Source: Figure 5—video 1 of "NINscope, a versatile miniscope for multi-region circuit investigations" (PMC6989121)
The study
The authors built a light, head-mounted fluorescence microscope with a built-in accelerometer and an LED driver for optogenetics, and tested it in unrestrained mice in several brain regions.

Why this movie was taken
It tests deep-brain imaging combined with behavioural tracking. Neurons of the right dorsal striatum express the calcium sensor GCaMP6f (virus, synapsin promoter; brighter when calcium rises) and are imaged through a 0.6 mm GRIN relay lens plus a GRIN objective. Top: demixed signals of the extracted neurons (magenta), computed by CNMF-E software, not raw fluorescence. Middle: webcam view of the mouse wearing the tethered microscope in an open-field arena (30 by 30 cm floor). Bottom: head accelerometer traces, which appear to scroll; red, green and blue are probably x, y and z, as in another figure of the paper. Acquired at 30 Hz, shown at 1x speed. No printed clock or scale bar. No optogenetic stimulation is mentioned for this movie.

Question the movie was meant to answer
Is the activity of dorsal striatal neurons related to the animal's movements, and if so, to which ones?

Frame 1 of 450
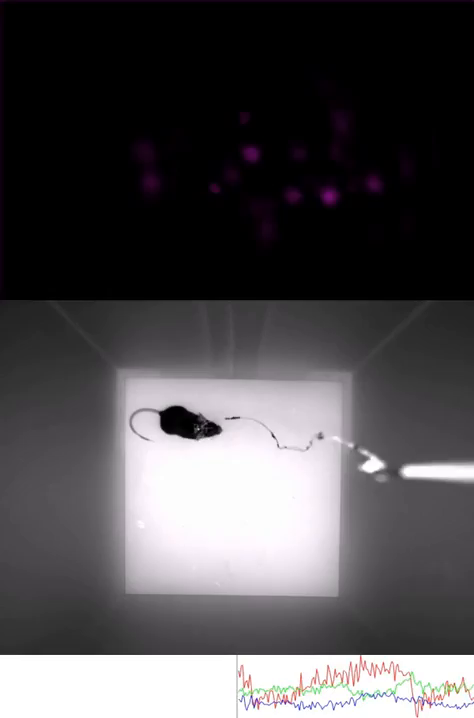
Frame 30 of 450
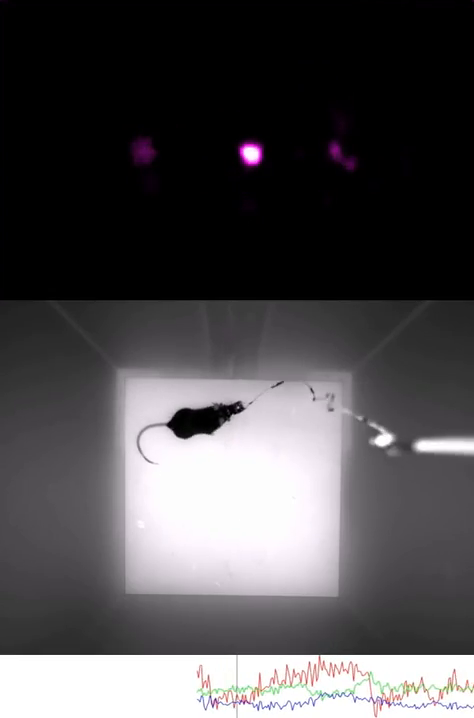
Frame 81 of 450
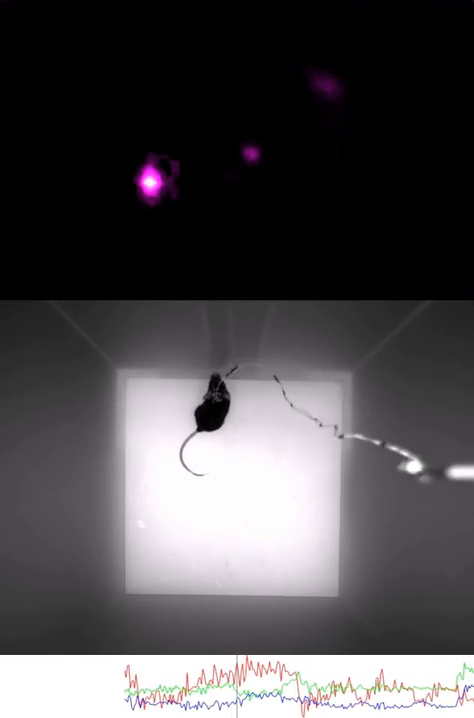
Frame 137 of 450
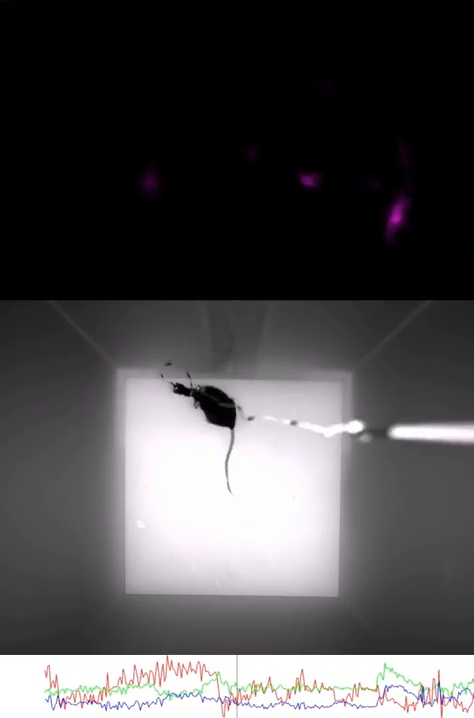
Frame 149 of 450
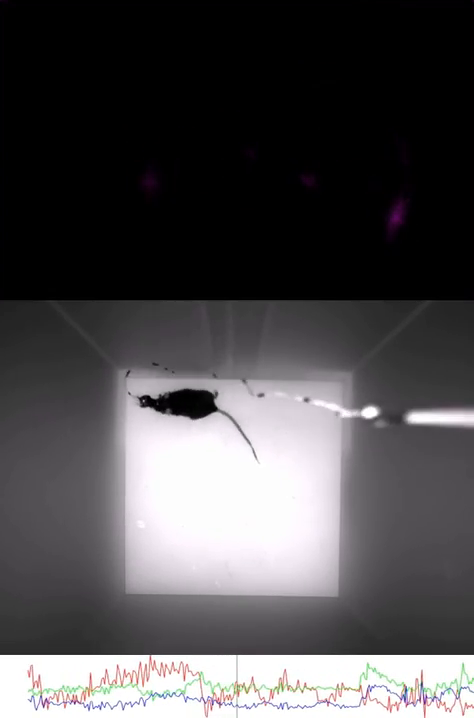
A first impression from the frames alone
Bursts cluster at particular arena headings, which may explain why similar left turns were active or silent. Seen: nearly all transients begin while the head points toward the tether-side wall or the far wall. These include the first responders near frame 16, the wall and rear cells at 77-129, the lateral cell at 309, the ensemble at 337-359 and the lone cell at 407. During the long dark stretch (134-308) the mouse mostly faces the opposite side wall or back into the arena, and no new cell lights when it returns to those headings at 424-450. The frame 133 cell is an exception, because the mouse is already swinging toward the opposite side. Established: head-direction and place-related firing has been reported in rodent dorsal striatum. Inference: heading, visual scene or location may gate these cells. That would account for the silent left turns at 156-229 and 257-307, which turn speed, size and direction did not explain. With one pass through each heading, time, wall contact and slow state changes are confounded with it.

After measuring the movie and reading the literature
Striatal bursts and heading: one path, no proof
Bright brain-cell flashes in this 15-second clip do fall mostly (30 of 32) while the mouse faces two sides of the arena, but it turned through those directions only about twice, repeat flashes of the same cell matched direction no better than chance, and the "silent" stretch holds weak events the movie cannot show, so direction-dependent firing is not shown.

The deciding test, many passes through each heading with competing predictors, cannot be run: this is one mouse on one 15-second path, and no other striatal movie exists. What follows is therefore limited to this clip.

Does heading decide when these neurons fire, explaining why some left turns were active and others silent? The bare pattern is there. Thirty of 32 bright onsets, none between frames 132 and 306, occur with the head toward the tether side or far wall, directions held 56% of the time; shift tests are borderline. But the mouse crossed that boundary only three times. The result nearly restates that the clip has an active start, a quiet middle and a late burst.

The quiet middle is partly a display effect. The panel is frozen by compression over most of frames 197-306. Figure 5C appears to plot the same 15 seconds, and its raster places about 7 of 83 events in that gap, three together near frame 254 at about -124 degrees, close to a strong head movement. The depletion is real; the silence is not.

Do single cells keep a heading? Of five cells seen twice, three repeat within 55 degrees and two are 138 and 179 degrees apart. On average they match no better than randomly paired onsets (81 against 58 degrees). Five pairs is few, but nothing here supports tuning.

Is heading sufficient? In one corner, facing the active sector, there were no bright onsets in 309-334, 16 in 335-360 and none in 361-404 while the mouse was nearly still. Against my reading, if the webcam lags by 10 frames the passes look more consistent with heading. The still stretch stays almost entirely empty either way.

Movement is not shown to be the cause either. The same shift test gives borderline values for jerk and head speed and weaker ones for turning; the fastest body movement had no bright onset, and two equally large left turns had at most one.

The most likely account, by inference, is sparse and unreliable action- or state-linked recruitment with heading confounded. The paper reports contraversive modulation in five mice, and later imaging found low single-neuron reliability, with subsets changing from moment to moment, so a silent turn needs no heading gate. Head-direction and wall signals are known in rat striatum, and a wall contribution or slow state change remains open. The paper plots the activity but, in what I read, not the heading. Nothing new is established.

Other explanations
1. Head-direction tuning of single cells (about 5%). For: pooled clustering; 3 of 5 repeat pairs within 55 deg at zero lag; 31 of 939 units in rat dorsomedial striatum were head-direction cells. Against: repeat pairs match no better than random pairing; the best-matched pair (r 0.99) is 173-179 deg apart at every lag tried; independent cells should not all prefer one half of the compass (inference). 
2. Egocentric wall or place coding (about 10% for some contribution). For: the mouse is at the far wall at 77-129 and reaches its head toward it at about 355-404; 171 of 939 rat DMS units were egocentric boundary cells. Against: it stays in the same corner, near walls, in both the quiet stretch and the ensemble, and events at 16-60 are away from the wall. No bearing or distance to wall was measured. 
3. Slow arousal or network state (about 30%, overlaps the best explanation). For: a long decline, then one population burst at similar turn size. Against: weak synchronous events persist in the gap. Cannot be tested with one gap. 
4. Pure display artefact. For: clipping at 255 and a frozen dark end. Against: C_raw traces and raster also show low activity there. Explains full blackness, not the depletion. 
5. Timing offset. Webcam motion lags the accelerometer by about 5-9 frames; calcium-webcam lag is unknown. The pooled pattern is little changed, but the pass-by-pass comparison is.

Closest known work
PMC6591168 (opened), nearest for heading: rat dorsomedial striatum, open field; 31 head-direction cells, 19 stable allocentric spatial cells and 171 egocentric boundary cells of 939. Same: orientation and wall signals in striatum. Differs: rat, single units, long sessions, shuffles, cue rotation. 
PMC11057506 (opened), nearest for the behaviour puzzle: mouse dorsal striatum microendoscopy with accelerometer; contralateral-turn preference, distinct subsets recruited moment to moment, low single-neuron reliability. This offers a reason why similar turns may be active or silent without heading. Differs: sparse labelling, many turns. 
PMC10435545 (opened): mouse open-field striatal imaging; cells encode behaviours including turns, more cells for contralateral turns. Differs: pathway-specific; passages read do not test heading. 
PMC6034886 (not opened; abstract opening only): visual motion coding in rat DMS. 
PMC6989121: source, opened. 
Left as new: nothing established; only an untested suggestion of a population-wide heading gate.

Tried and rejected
Hidden weak transients sought in the dark stretch by gain and 4-frame rises: the panel is exactly frozen, so that null means nothing; the published raster was used instead. 
Webcam lags of 0-10 frames: pooled clustering survives; pass-by-pass contrast does not survive unchanged. 
Movement predictors with the same shift test: borderline, not better than heading, so a movement cause is not claimed as shown. 
Same-cell heading repeat against random pairing: no excess match, but only 5 pairs. 
Late 1-4 grey-level 'rises' at 363-450 treated as compression noise. The first body mask was replaced by the checked tracker. Joint regression not attempted: one path cannot support it.

